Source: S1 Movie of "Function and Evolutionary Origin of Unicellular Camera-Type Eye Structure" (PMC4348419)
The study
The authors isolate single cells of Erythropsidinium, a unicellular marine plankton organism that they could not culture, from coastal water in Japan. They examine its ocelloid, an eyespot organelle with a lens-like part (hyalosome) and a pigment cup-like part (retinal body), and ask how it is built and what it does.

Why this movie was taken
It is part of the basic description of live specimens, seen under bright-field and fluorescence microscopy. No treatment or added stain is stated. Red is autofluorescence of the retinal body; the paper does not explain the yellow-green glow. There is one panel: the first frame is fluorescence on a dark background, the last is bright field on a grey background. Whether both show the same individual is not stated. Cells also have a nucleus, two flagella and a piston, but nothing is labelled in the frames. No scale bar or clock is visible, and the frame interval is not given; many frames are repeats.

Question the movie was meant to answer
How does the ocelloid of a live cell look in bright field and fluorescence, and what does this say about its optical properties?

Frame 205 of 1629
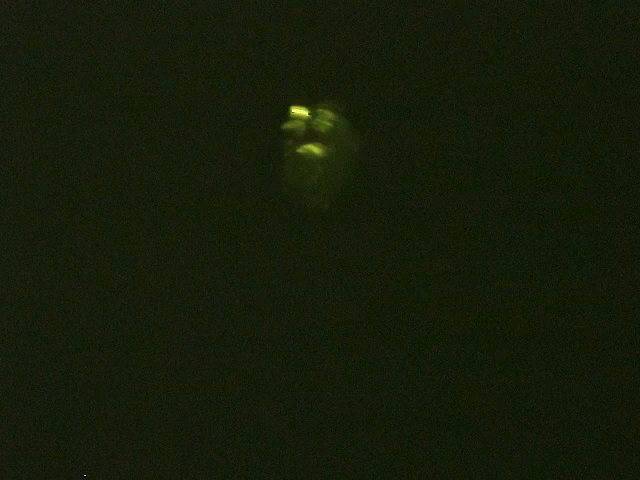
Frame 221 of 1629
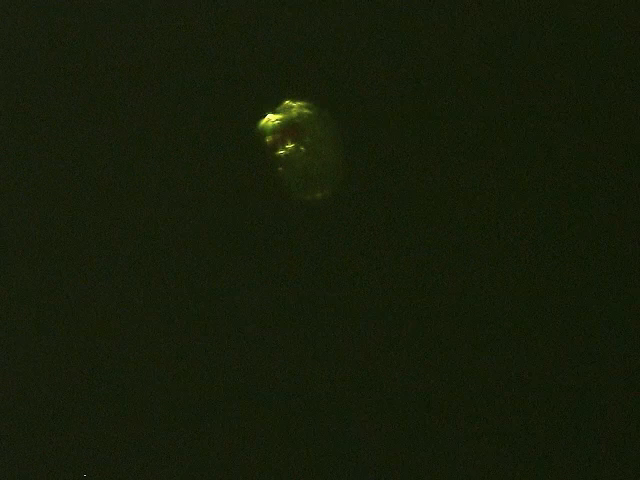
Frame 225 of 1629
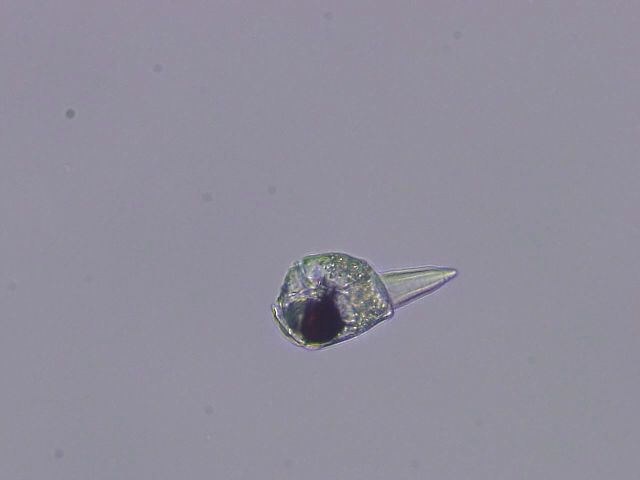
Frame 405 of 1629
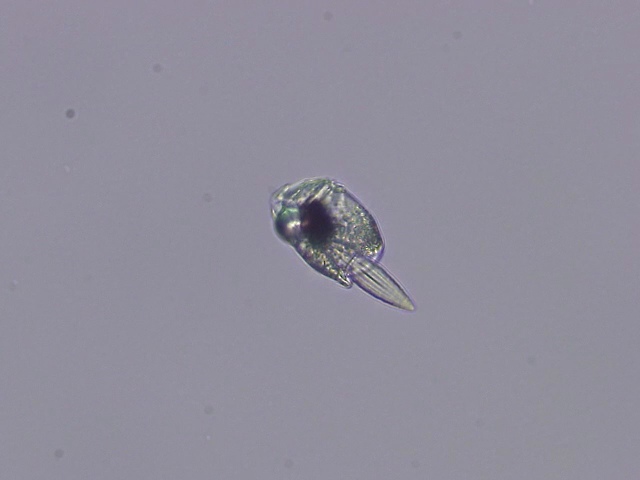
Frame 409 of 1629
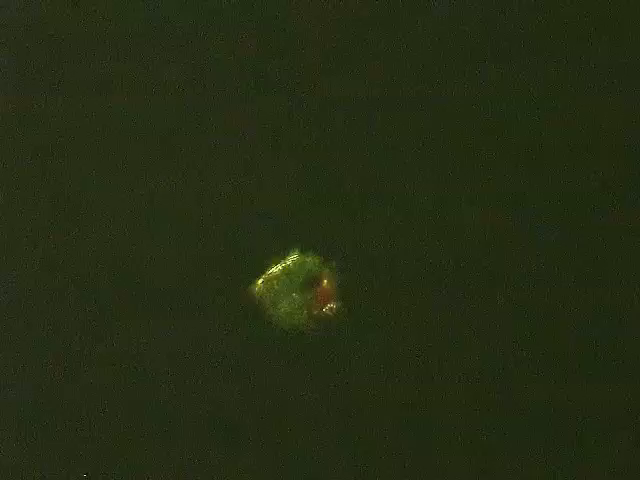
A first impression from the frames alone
One piston cycle leaves the cell displaced, although the piston returns to nearly its starting shape. The body shifts away from the piston side between 326 and 373 as the thread extends. At 405 the thread is withdrawn and the piston is again a cone, yet the body has stayed near its new position. From established physics, a strictly reciprocal stroke gives no net movement when inertia is negligible, whatever the stroke speed. Net displacement would therefore require inertia, a different shape path on withdrawal, flagellar help or contact with a surface. The cone-plus-thread form might allow a non-reciprocal path, for example if the thread coils or folds inside the cone on withdrawal.

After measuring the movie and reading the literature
Eyed plankton cell shifts as its piston extends
In the one complete piston stroke on film, this single-celled plankton is displaced by about a third of its length while the thread shoots out and does not come back when the thread is pulled in, but a second filmed extension moved its cell hardly at all, and the cause is untested.

The cause of this movement cannot be tested in these files: flagella are unresolved, distance to the glass and real time are unknown, and only one complete piston cycle was filmed.

Erythropsidinium carries a piston at its rear, a cone that shoots out a thin thread and pulls it back. The first reader saw the cell end in a new place after one cycle. That is confirmed, in 1 of 1 complete cycles. Registering the body between sharp frames, it moves 40 px away from the piston while the thread extends (355-373) and 1.3 px back as it is withdrawn (376-382), ending 39 px from its start along that axis. Just before and after, axial motion is almost nil (+0.1 and -0.3 px), so earlier drift does not explain it.

Was the stage nudged? In another bright-field clip it was: at 1264-1270 a scratch and background texture move with the cell. I had first used that jump as evidence that cells shift without strokes, and I withdraw it. A fluorescence jump at 1057-1069 cannot be checked, because its background carries no usable texture. In the stroke clip the same test finds no background shift, although its marks might lie in the optics. Tip and body also move in opposite directions, which a stage move alone cannot produce. The displacement is therefore probably the cell's own.

Is the visible stroke enough? A simple drag estimate gives 6-15 px of recoil, against 40 seen. The first step fits recoil; the next, in blurred frames, is far too large. The only other filmed extension adds about 110 px of thread and moves its cell about 5 px, as recoil alone would. So a large shift accompanies 1 of 2 extensions. The second was slower in frames, so the pair is not matched. I favour an extra push during extension, from flagella or the glass, at about 45%.

Against that reading, the shift follows the piston axis within about 4 degrees, and a push during extension does not explain the missing return. Several unseen strokes between the sparse images are possible, and so is a withdrawal path that differs from extension. A thickened stub is visible at 379, but no fold is resolved. The reader's physics is sound (PMC4241991); the coiling idea is untested.

The source text and figures I read do not report piston movement. The nearest opened paper, PMC2694157, describes rapid repeated contraction with unknown function. What is left as new is one measured cycle with unequal recoil; Gómez 2017, unread, may already cover piston-linked movement.

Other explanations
1. Several strokes between sampled images (about 20%). For: sparse images, unknown interval, about 107 px withdrawn between neighbouring images, blurred bodies. Against: thread lengthens steadily in the sampled images 358-373; repeated reciprocal strokes would still give no net movement without inertia or another asymmetry.
2. Non-reciprocal piston path, such as smooth sliding out and tip-first collapse or folding in (about 12-15%). For: 40 px out against 1.3 px back; a short thickened yellowish stub at 379. Against: no coil or fold is resolved; sliding out predicts at most about 15 px; the second extension shows no excess. That extension took more frames (about 42 against 18), so the two are not matched.
3. Stage movement or flow (about 7%). For: a stage move did occur in another clip. Against: no background shift in this clip by the same test, tip and body oppose, shift follows the piston axis. Limit: this clip has no scratch known to belong to the sample, and local flow is not tested.
4. Inertia (about 3%). Reynolds number about 0.003, but only with guessed scale and time.
The remainder (about 10%) is unknown, including errors in the simple drag model.

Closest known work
Nearest opened: PMC2694157: the piston is a posterior tentacle with rapid, repeated contraction, function unknown. Same structure and contractility. Left as new: one measured cycle with 40 px of shift on extension and 1.3 px of return on withdrawal.
PMC13560084 (opened): prey capture with the piston, citing Gómez 2017; no stroke mechanics in the passages read.
PMC4241991 (opened): states the scallop theorem; an artificial swimmer.
PMC4348419 (source, opened): no displacement reported.
Gómez 2017 (J Phycol 53:629-641), on ocelloid and piston function, did not come up in the searches and was not read. It may already describe piston-linked movement, so novelty is uncertain.

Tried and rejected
- Withdrawn after testing: the bright-field jump at 1264-1270 as a shift without a stroke. The background moves with the cell.
- Withdrawn: the fluorescence jump at 1057-1069 as a counter-case. Background correlation finds nothing at any shift (peaks 0.03-0.04), so the test has no power there.
- Earlier drift carried on: rejected; it is sideways and rotational with almost no axial part.
- Image shift or splice within 226-406: rejected.
- Tip anchored while the body pushes off: not supported; the tip advances in every step. Brief tip resistance at 361->367 is not excluded.
- Fluorescence burst 436-475: cell tumbles, no piston clear. Frames 1378-1441: turning and blurred. Neither is usable.
- Centroids understated the 1264-1270 shift; registration replaced them.
- A call to read PMC9824129 for the piston found no match.

